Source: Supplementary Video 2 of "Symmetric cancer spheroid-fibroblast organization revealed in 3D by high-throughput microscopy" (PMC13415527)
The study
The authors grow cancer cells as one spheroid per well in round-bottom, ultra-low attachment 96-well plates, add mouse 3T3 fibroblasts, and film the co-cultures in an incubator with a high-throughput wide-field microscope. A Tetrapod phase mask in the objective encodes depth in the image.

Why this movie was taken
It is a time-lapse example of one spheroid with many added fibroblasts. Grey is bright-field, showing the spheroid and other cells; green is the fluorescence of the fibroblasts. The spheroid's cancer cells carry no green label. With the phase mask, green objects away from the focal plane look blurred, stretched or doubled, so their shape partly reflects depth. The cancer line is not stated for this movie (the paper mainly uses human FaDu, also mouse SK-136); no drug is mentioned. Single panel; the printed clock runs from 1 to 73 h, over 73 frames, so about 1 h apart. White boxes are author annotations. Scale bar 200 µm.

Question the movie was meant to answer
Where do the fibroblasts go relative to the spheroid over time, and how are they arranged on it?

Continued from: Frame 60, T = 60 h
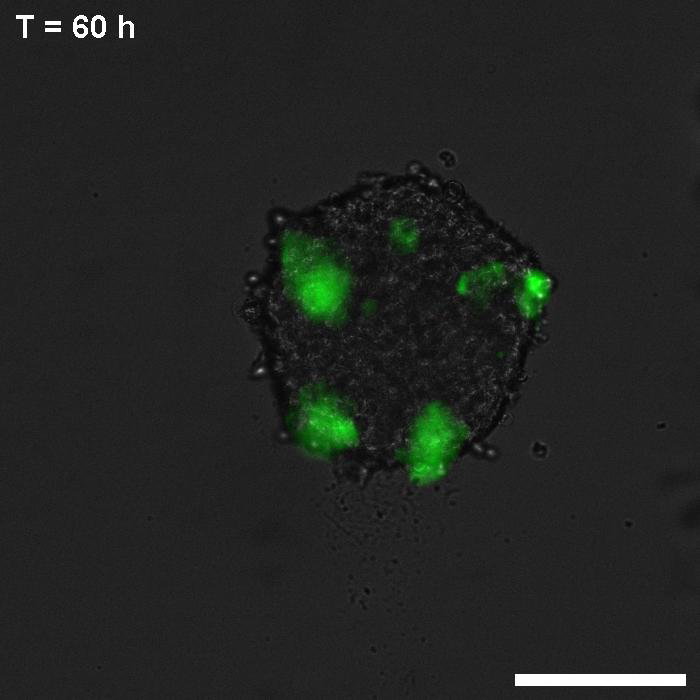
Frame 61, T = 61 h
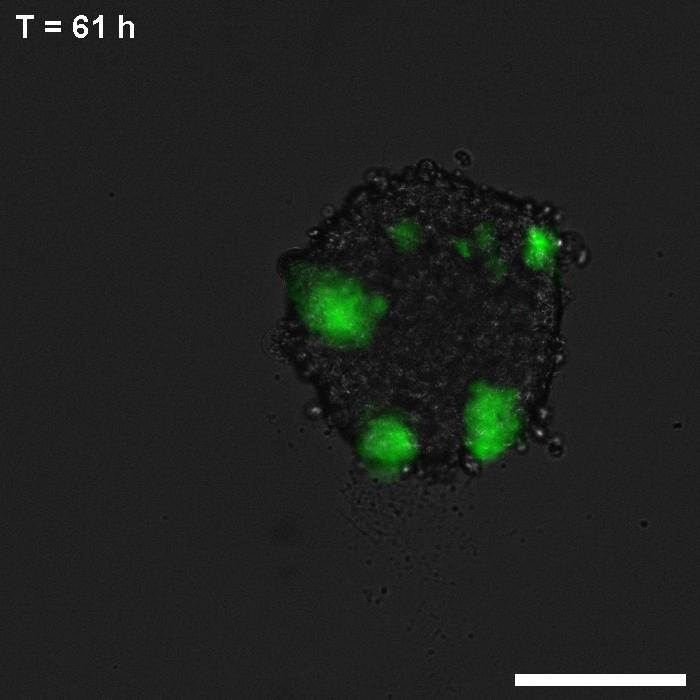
The fibroblasts tighten at the rim but come apart on the upper face, extending the divergence seen since 55 h. The rim knot's two foci regather into one bright mass, whereas the nearby face lobes separate into three small, dimmer foci. Strongly cohesive cells probably contract together at the rim while thinly connected ones lose contact or shift in depth. The lower patch nearest the large knob becomes compact and nearly circular, and the former mound beyond it, which had jutted past the rim, now lies mostly over the face. Both changes fit contraction, though tilt could contribute to the second. The small spot beside the large knob now joins it as a short lobe, probably by renewed fibroblast contact.

The assembly turns roughly 15 to 25° counterclockwise in unchanged order, reversing much of the earlier clockwise turn. The slide seen at 60 h slows to roughly 20 µm relative to debris. Together these motions bring a stalk of unlabelled cells up to a free round cell near the lower rim, though attachment is unproven. Unlabelled cells also jut out beside the rim knot.

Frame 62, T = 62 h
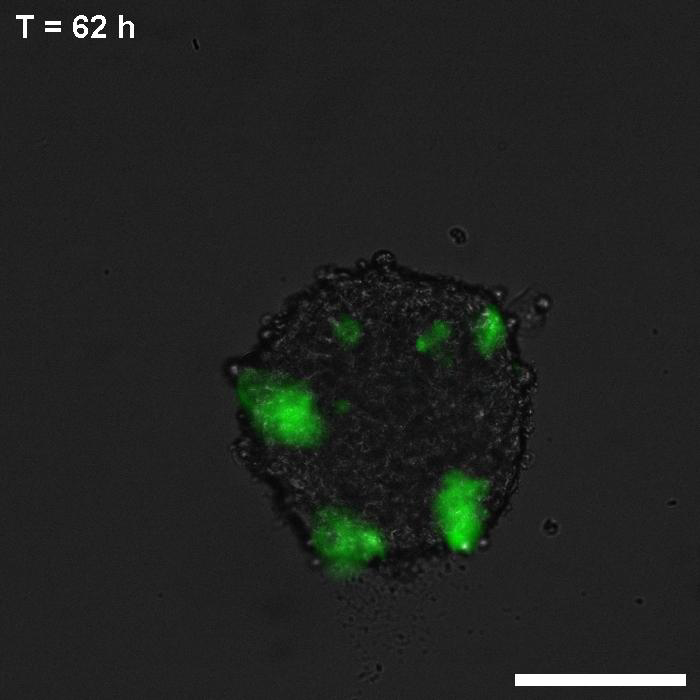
The spheroid slides farther again and in a new direction, toward the flank that bears the large knob. Relative to surrounding debris, it moves roughly 45 to 50 µm while turning very roughly 5 to 10° counterclockwise, carrying the fibroblast patches in unchanged order. This differential motion also tests attachment. The round cell near the lower stalk stays put with the debris, so it was not firmly attached, whereas the unlabelled cells beside the rim knot follow most of the way and now trail beside a thin strand, probably a tether. Traction, settling on the curved floor or a disturbance could drive the slide.

The fibroblasts keep exchanging contacts. Two of the three face foci rejoin as a short band, but the large knob's small lobe separates again. The lower patch nearest the large knob becomes uneven, while the former mound beyond it narrows toward a bright tip at the rim. The compaction seen at 61 h was therefore brief, consistent with labile cadherin contacts, although tilt during the slide could also alter outlines.

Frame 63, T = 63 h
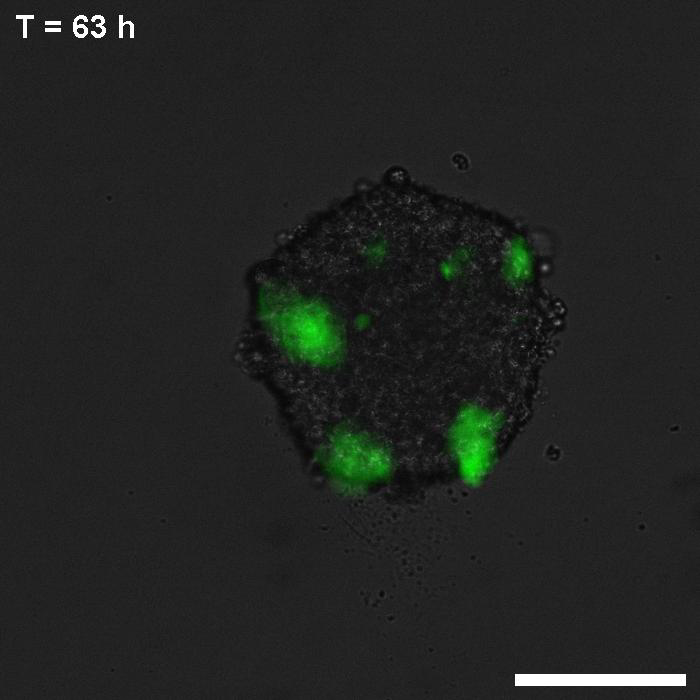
The spheroid slides part of the way back, by roughly 15 µm relative to stationary debris, and its rotation also reverses, by about 5° clockwise, with the patches in unchanged order. The slide therefore has no sustained direction. It brings the rim knot against the pale unlabelled body trailing beside it. Because that body stays almost still with the debris, the gap closes mainly through movement of the spheroid rather than by reeling in through the strand I called a probable tether at 62 h. Nearby, round unlabelled cells bulge more from the rim, either loosening or turning into profile.

The fibroblasts stay at their corners. The lower patch nearest the large knob regains a rounder outline and the knob becomes a smoother oval, probably through renewed cohesion and contraction, while its small satellite remains separate. On the upper face, one focus dims and the short band fades except at one bright end, so fibroblast contacts there are probably weakening, although depth changes could also dim them. Most of the face remains bare.

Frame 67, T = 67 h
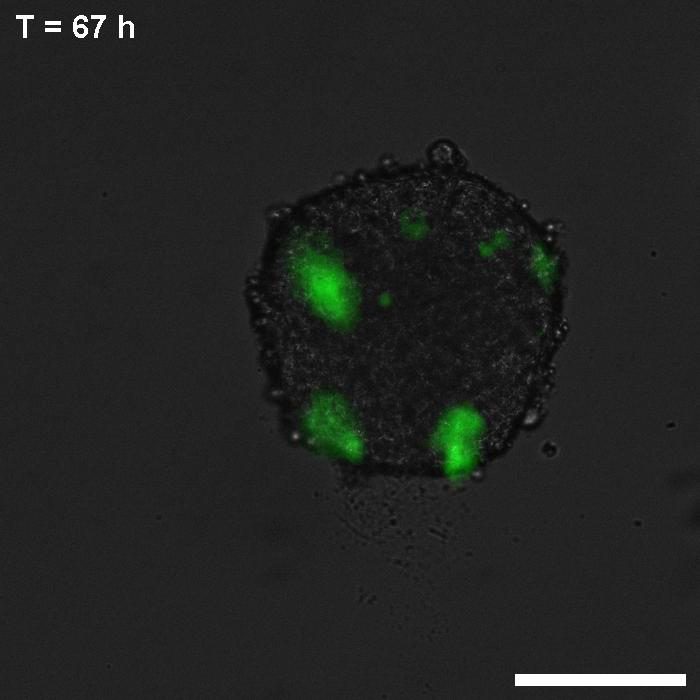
The fibroblasts lose signal in several patches and draw away from the rim on one side as the spheroid fills out there. The large knob, which reached its corner at 63 h, lengthens and by 66 to 67 h lies inside a clear margin of cancer cells, while the concave flank between it and the nearest lower patch fills out. This fits fibroblast pulling having held that flank inward and now easing, although growth or tilt could produce the same view.

The rim knot dims to less than half by 67 h, and the lower patch nearest the large knob loses about a quarter of its signal, whereas the knob changes less. Cells there may be spreading, leaving, shifting in depth or being covered by cancer cells. That lower patch also extends a short tail by 65 h, and the mound beyond it becomes waisted by 66 to 67 h, so contacts still remodel inside each patch. The knob's satellite fades at 65 h but returns, which suggests a depth change.

Relative to debris, the spheroid slides roughly 25 µm by 64 h, then partly backs up, so its motion lacks lasting direction. It turns about 15° clockwise, fastest between 65 and 66 h, in unchanged order. This swings a protruding rim cell against a stationary free cell; attachment is unproven.

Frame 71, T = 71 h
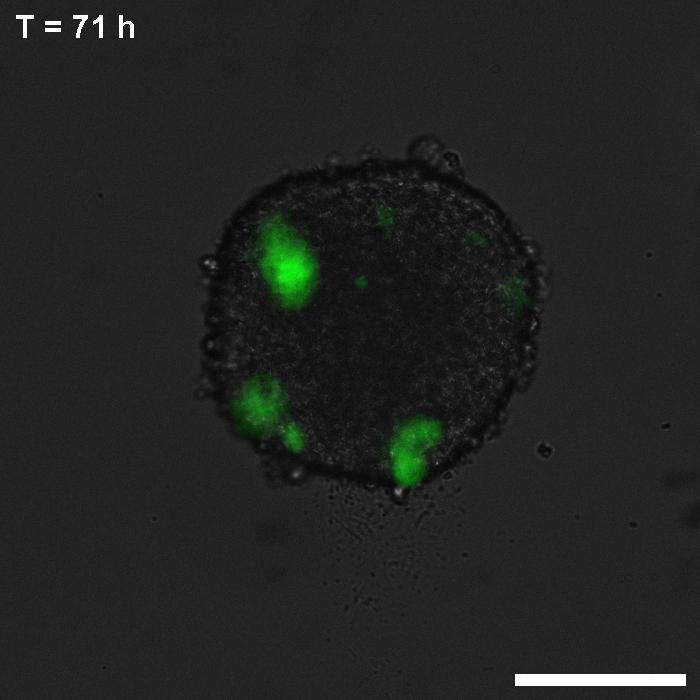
The fibroblast signal keeps fading, now in a lower patch as well as on the upper side, while the cancer-cell mass grows. On the upper face, an arm nearly reaches the rim knot at 68 h but retracts by 69 h. The foci then fade, and the knot dims sharply after 70 h. The mound farther from the large knob loses about 30% of its signal by 71 h. The large knob instead shortens into a compact oval without dimming, so bleaching that affects all patches alike cannot explain the loss; the fading cells may be dying, dispersing, leaving focus or becoming covered. The tail of the lower patch nearest the knob nearly pinches off by 71 h.

At roughly 380 µm across, against 230 µm at 1 h, the spheroid has probably grown by cancer-cell division, though flattening would also widen it. Its outline stays nearly circular, with a slight corner at the mound, so little of the earlier angularity remains; growth, tilt, cancer-cell surface tension or easing of fibroblast pull could each account for that.

The spheroid slides roughly 40 µm, mostly after 70 h, and turns about 5 to 10° clockwise. The free cell stays behind, so it was not firmly attached.

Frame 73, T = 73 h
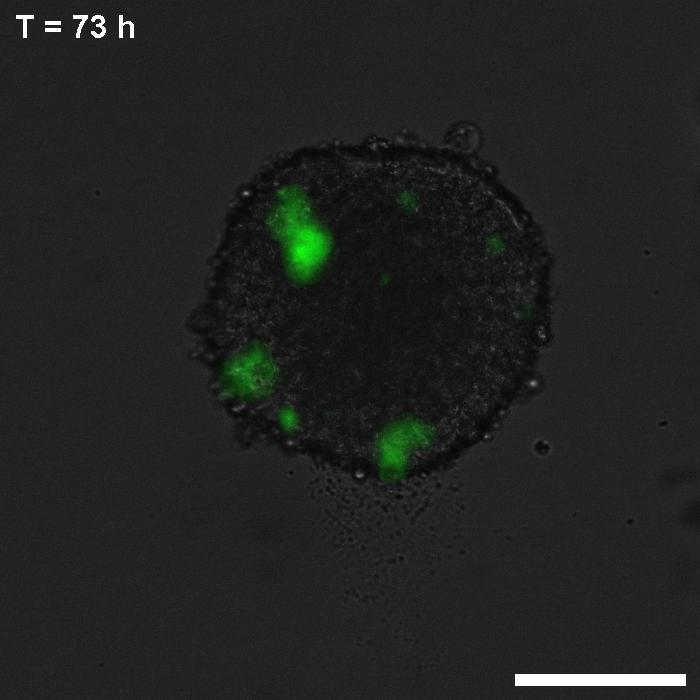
The fibroblasts end the movie as separate patches embedded at or lying on the spheroid, still exchanging contacts rather than closing into a coat. The tail of the lower patch nearest the large knob pinches off by 72 h and stands clearly apart at 73 h. The large knob becomes waisted, with a bright core and a dimmer lobe toward the rim, while the remaining lower patch, the former mound, bends an arm over the face and loses about a third of its signal in two hours. Probably weak cadherin links give way under contraction while cohesive cores hold, although depth could alter these outlines and brightnesses. The rim knot fades almost completely, so its cells have probably dispersed, died or left focus; faint face foci persist.

The outline stays nearly circular. The flank between the lower patches is rather straight, but no measurable angularity returns, so this is weak evidence of remaining tension. The assembly turns roughly 10° clockwise and slides about 15 µm relative to debris, keeping patch order. Large, persistent patches therefore act mainly as attached passengers, but this projection cannot establish whether any fibroblasts invaded the cancer-cell mass.

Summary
Suspended fibroblasts can grip only each other, the cancer cells or deposited matrix. At 1 h they are mostly round, lying in loose chains, clumps and singly around the spheroid. By 3 h they have gathered into a few clusters on it, probably through cadherin binding and actomyosin contraction; in other suspended fibroblasts, N-cadherin levels appear to govern such compaction [PMC7787963]. The clusters become patches by 19 h. Two small clusters stand off the rim around 25 h, then shift along it and join the nearest attached patches by 30 to 36 h, when the spheroid is nearly pentagonal with fibroblasts at most corners. The fibroblast signal doubles in extent by about 46 h, then falls back almost to its starting extent. Throughout, patches split, merge and compact while largely keeping their order, as if strong internal cohesion is balanced against labile links.

The assembly turns back and forth, and from 56 h it also slides tens of micrometres to and fro without lasting direction, carrying the patches along. Meanwhile the spheroid widens from about 230 to 390 µm, probably through cancer-cell division, perhaps helped by flattening. Its outline loses most of its angularity by 52 to 58 h. After 60 h the upper-side patch and both lower patches lose signal, while the large knob holds. At 73 h three main patches, one detached lobe and faint foci remain.

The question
The fibroblasts gather on the spheroid within hours and stay as discrete patches at its rim and over its face; they never close into a coat. Their signal covers under a fifth of the projected spheroid at 10 h, about a quarter at 36 h and about a tenth by 70 h. The frames at 1 and 3 h show the gathering, 25 to 32 h show small clusters joining attached ones, and 61 and 73 h show large bare areas remaining. Late on, the large knob lies inside a margin of cancer cells.

The movie answers the question partly. Position in projection and patchiness are clear. Depth is not: signal over the face could lie above, below or within the spheroid, and the phase mask alters its shape. Invasion therefore remains unresolved, as does whether attraction or the curved floor brought the cells in.

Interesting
1. The spheroid is most angular at 22 to 34 h, with fibroblasts at its corners. In the paper's movie of a spheroid with only a few fibroblasts, the outline stays nearly circular at similar size, so fibroblasts may pull on the cancer tissue. Confidence is moderate: that spheroid is not a matched control, and this one rounds before its patches fade, so growth may also smooth it. Laser-cutting a flank, or adding blebbistatin, should relax the corners if tension holds them.

2. Fibroblast signal grows from about 9,700 to 20,800 µm² between 10 and 46 h without becoming a coat. Division, spreading and reporter brightening could all contribute; signal also roughly doubles in the sparse movie. Cohesion exceeding adhesion to cancer cells would keep the patches discrete. I am confident of the rise, less so of the cause. EdU labelling, nuclear counts and N-cadherin knockdown would separate these.

3. The upper-side patch fades almost completely and both lower patches lose more than half their signal from 53 to 73 h, while the large knob stays bright. Bleaching that affects all patches alike cannot explain this. The cells may die, disperse, move out of focus or be covered by growing cancer tissue; confidence in any one cause is low. Confocal or light-sheet imaging with a death dye and a nuclear fibroblast label would decide, and would also test invasion.

